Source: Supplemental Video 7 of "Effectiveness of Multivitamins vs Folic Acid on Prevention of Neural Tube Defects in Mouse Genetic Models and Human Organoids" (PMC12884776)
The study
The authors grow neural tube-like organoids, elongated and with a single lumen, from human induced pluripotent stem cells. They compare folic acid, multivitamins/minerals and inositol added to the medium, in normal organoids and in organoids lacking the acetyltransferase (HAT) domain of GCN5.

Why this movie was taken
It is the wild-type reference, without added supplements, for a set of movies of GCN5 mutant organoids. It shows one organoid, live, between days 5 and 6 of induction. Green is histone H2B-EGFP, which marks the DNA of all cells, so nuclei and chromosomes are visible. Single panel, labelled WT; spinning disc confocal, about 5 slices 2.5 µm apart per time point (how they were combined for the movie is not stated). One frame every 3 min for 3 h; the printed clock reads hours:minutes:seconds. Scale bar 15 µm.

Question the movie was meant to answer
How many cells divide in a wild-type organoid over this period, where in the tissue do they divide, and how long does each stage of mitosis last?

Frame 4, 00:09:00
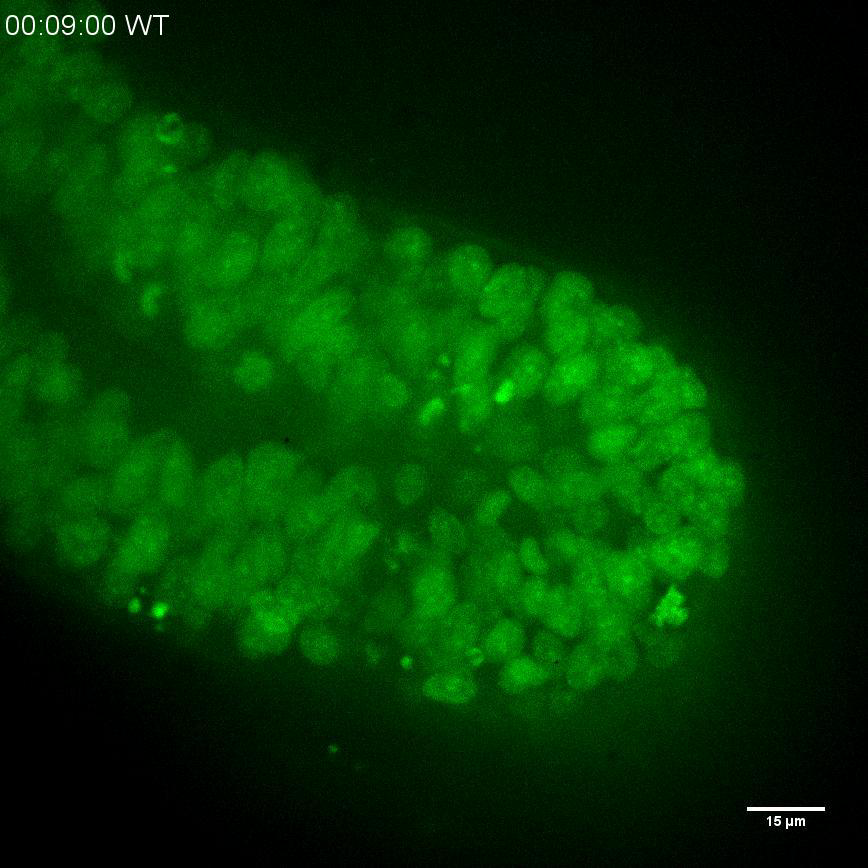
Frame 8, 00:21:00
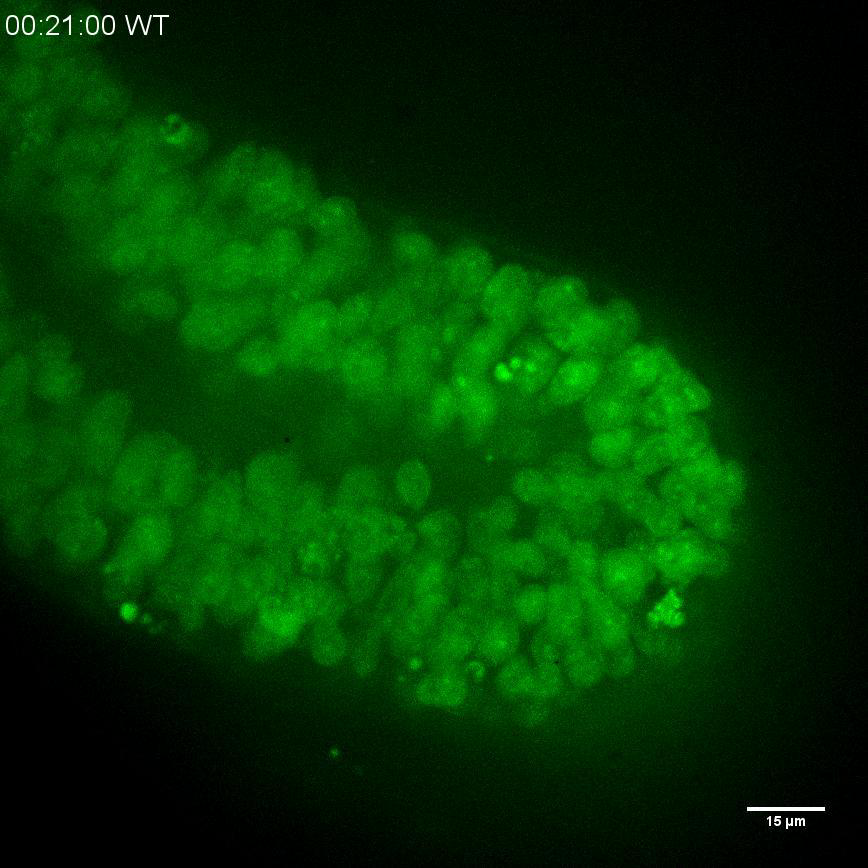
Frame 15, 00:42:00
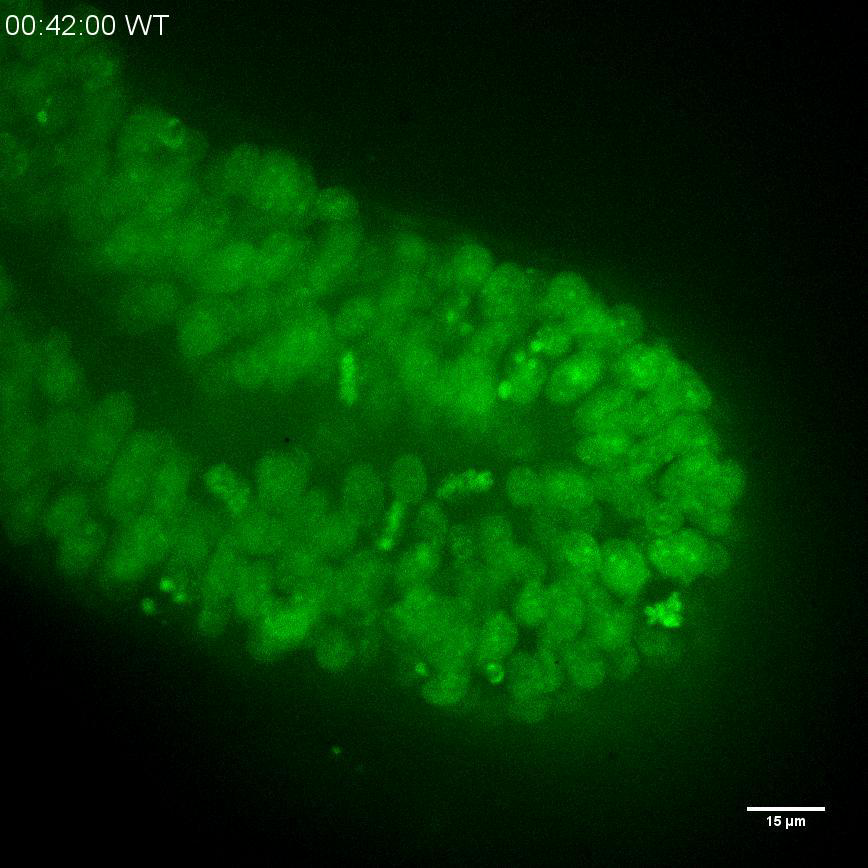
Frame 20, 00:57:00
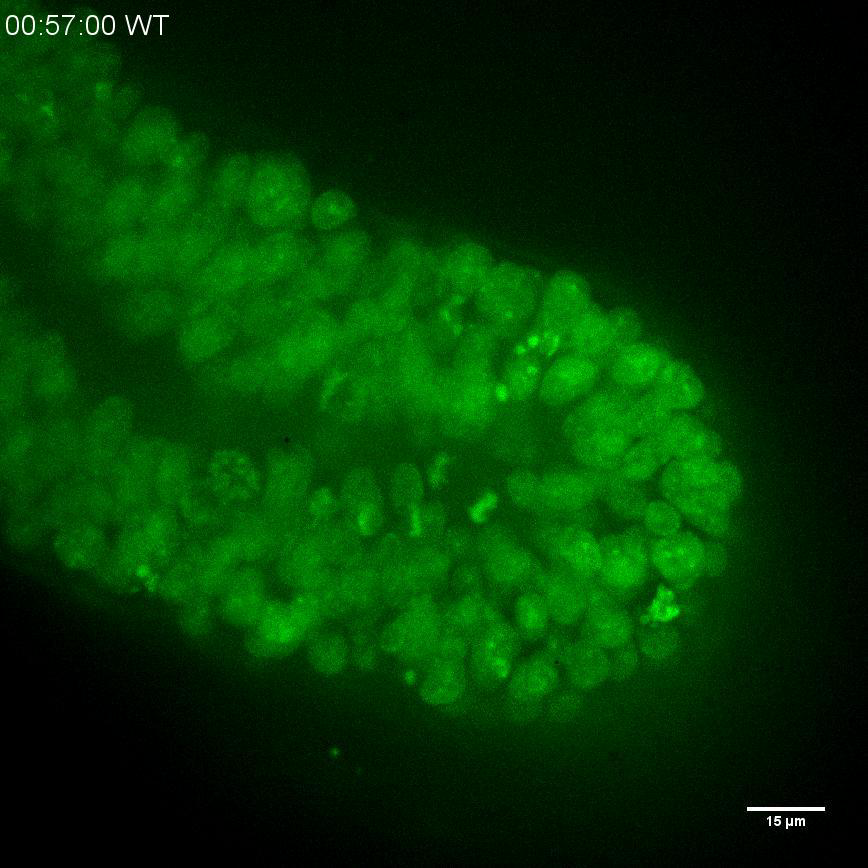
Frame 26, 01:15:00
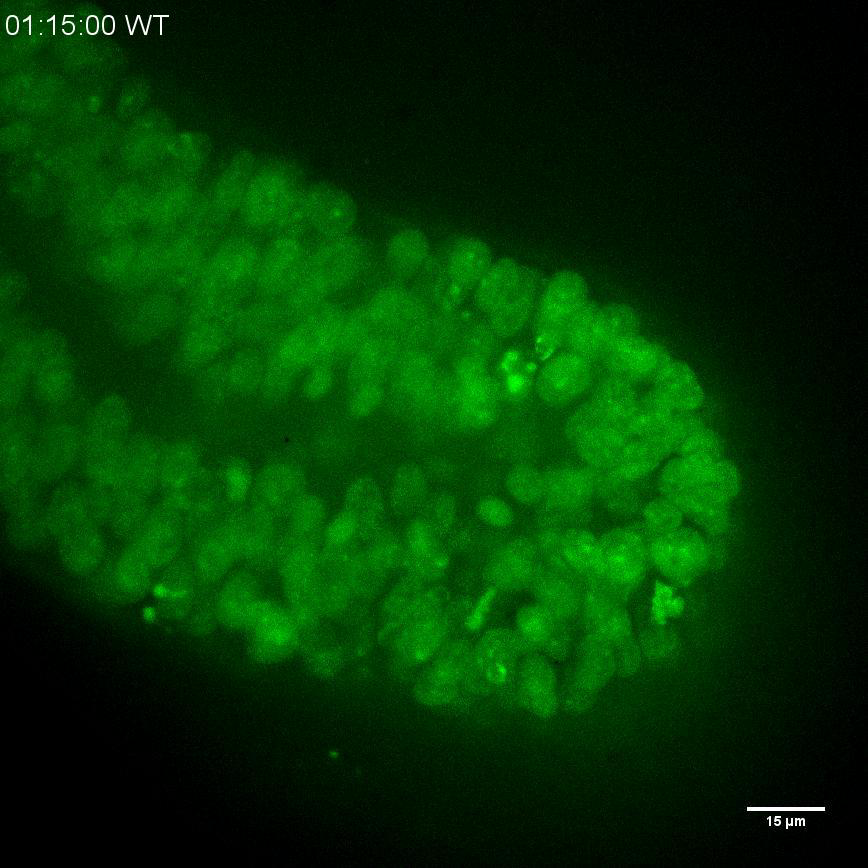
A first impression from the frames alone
Spindle appears to swing through several axes and to reorient by nearly 90° around anaphase onset. The frames show this cell's chromatin as a bar roughly perpendicular to the lumen at 00:36, an oblique bar at 00:39, and a bar nearly parallel to the lumen at 00:42 to 00:45. At 00:51 it is a clear ring with an empty centre, and at 00:54 two sets lie about 10 µm apart in the image plane. If the ring is a face-on plate, the spindle lay along the viewing axis at 00:51 and in the image plane 3 min later, so a large rotation coincided with chromosome separation. On a side wall both of those axes can lie parallel to the apical surface, so the last turn may be within the epithelial plane, from around the tube to along it. The bar at 00:42 to 00:45 would imply a temporary apicobasal spindle. In many epithelia spindles rotate in metaphase but settle before anaphase, so such a late swing would be unusual. The notes recorded the tumbling but not what the ring followed by in-plane separation implies. The final axis is also oblique, with one set deeper than the other, so the fate plane may be set only at the last moment.

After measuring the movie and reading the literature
Ring before separation is probably early anaphase
A dividing cell that seemed to flip its division machinery by 90 degrees at the last moment was most likely caught just as its two chromosome sets began to part, a stage that can look like a ring and looks similar in other cells and other movies.

No test available here can settle the case: the z-stack and a spindle marker are missing. What follows is the best reading of one cell.

The first reader saw a progenitor whose chromosomes formed a bar at several angles, a ring at 00:51, and two sets at 00:54, and inferred a spindle swing of nearly 90° as chromosomes parted.

The images are as described. The cell is isolated beside the lumen, there is no drift or splice, and bar, ring and sets share a centre. The bar turns from 87° to 44° to 13° between 00:36 and 00:42, then holds at 22° until 00:48.

The ring has a simpler reading. Its two bright arcs lie 5.6 µm apart on a line sloping 38°; three minutes later the sets lie 10.4 µm apart on a line sloping 37.5°, and the lower-right part is larger in both. Two sister plates starting to separate would look like this.

Eight other divisions, chosen by eye in this movie and three others, show the same order: bar, intermediate, separation. Four of eight intermediates are closed rings or boxes; four are open or paired plates. In 8 of 9 cells, including the focus cell, the direction in which the intermediate best splits into two lies within 20° of the next frame's axis; one cell is 39° off. Spacing fits too: 6.0 then 10.7 µm, against 2.4-6.6 then 9.7-11.5 µm.

Several measurements go the other way. The focus ring is rounder than all eight controls. A two-fold brightness test found the axis in only 4 of 9. The strength of the two-peak signal does not distinguish anaphase from rosettes that are not about to divide. Some out-of-plane tilt is therefore likely, and a full swing is not excluded. I give early anaphase about 85% and the swing about 8%.

What remains is plate rotation before anaphase, and a net in-image turn of 23-31° around its onset. That turn is the largest of seven non-mutant cells (the others 2-16°) and second of nine overall. The apicobasal pointing is inferred, because there is no apical marker.

Rotating spindles have been measured in human cerebral organoids, and metaphase rotation in vertebrate neuroepithelium is cited as known. The source paper measures cleavage angle, stage length and position; Figures 2, 4, 5 and S8 show no rotation.

The practical point is narrow: in these H2B movies at 3 min intervals, a hollow ring just before separation should not by itself be scored as a face-on plate.

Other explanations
1. Face-on annular plate, spindle along the viewing axis at 00:51 and back in the image plane within 3 min (first reader): about 8%. For: round, hollow, plate-sized ring, rounder than all 8 controls. Against: needs about 90° out and 90° back between 00:48 and 00:54 although the in-image axis changes only 23-31°, and chance agreement between the ring's arcs and the next axis. The filled centres of other face-on rosettes (f54-57 cell) are weak evidence, since these may be prometaphase, and one Video 2 rosette has a partly hollow centre (99 against rim 109 and background 76). 2. Early anaphase with a moderate out-of-plane tilt: a variant of the best explanation and a likely reason for the roundness; not separable without z. 3. Other causes, including ring and sets from different cells or slices: about 7% together; centres agree within about 4 px and nearby nuclei do not shift. 4. Splice, drift or repeated frame: excluded by a check.

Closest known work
Nearest opened: PMC12179144, spindle rotation measured at 5 min intervals with GFP-tubulin in radial glia of human cerebral organoids. Same: human neural progenitors at a lumen, rotating spindles. Differs: 5-week cortical organoids, spindle marker, no late 90° swing in the passages read. Also opened: PMC5839792, Xenopus epithelial spindles rotate, then oscillate before anaphase; PMC4958339, wing-disc spindle angles vary widely and are oriented about halfway to anaphase; PMC6959978, cites metaphase rotation in vertebrate neuroepithelia and shows reorientation in telophase in mouse epidermis. Not openable, title only: PMC6579107 (Adams 1996, metaphase spindles rotate in rat cortical neuroepithelium) and PMC3082188 (Peyre 2011). Left as new: nothing beyond one more example of metaphase rotation.

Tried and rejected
Drift, splice and repeats: nothing. Ellipse fit: nearly round, not decisive alone. Two-fold brightness test: failed on the controls (4 of 9 within 20°), so not used as support. Size of the two-peak score: does not separate anaphase from rosettes. Integrated intensity halves in f18 and recovers in f19, but sectioning and thresholding make it unreliable. My first draft gave intermediate spacing of 3.8-6.6 µm; Video 3 a is 2.4-2.6 µm, so the range is 2.4-6.6. Automatic bar angles are weaker in dim cells. Two comparison crops (Video 8 f3-10; Video 2, last row) gave no usable separation. The left-hand main-movie cell (f16-24) goes from bar to filled rosette for several frames, then to two groups: plate tilting does occur here, but before separation.

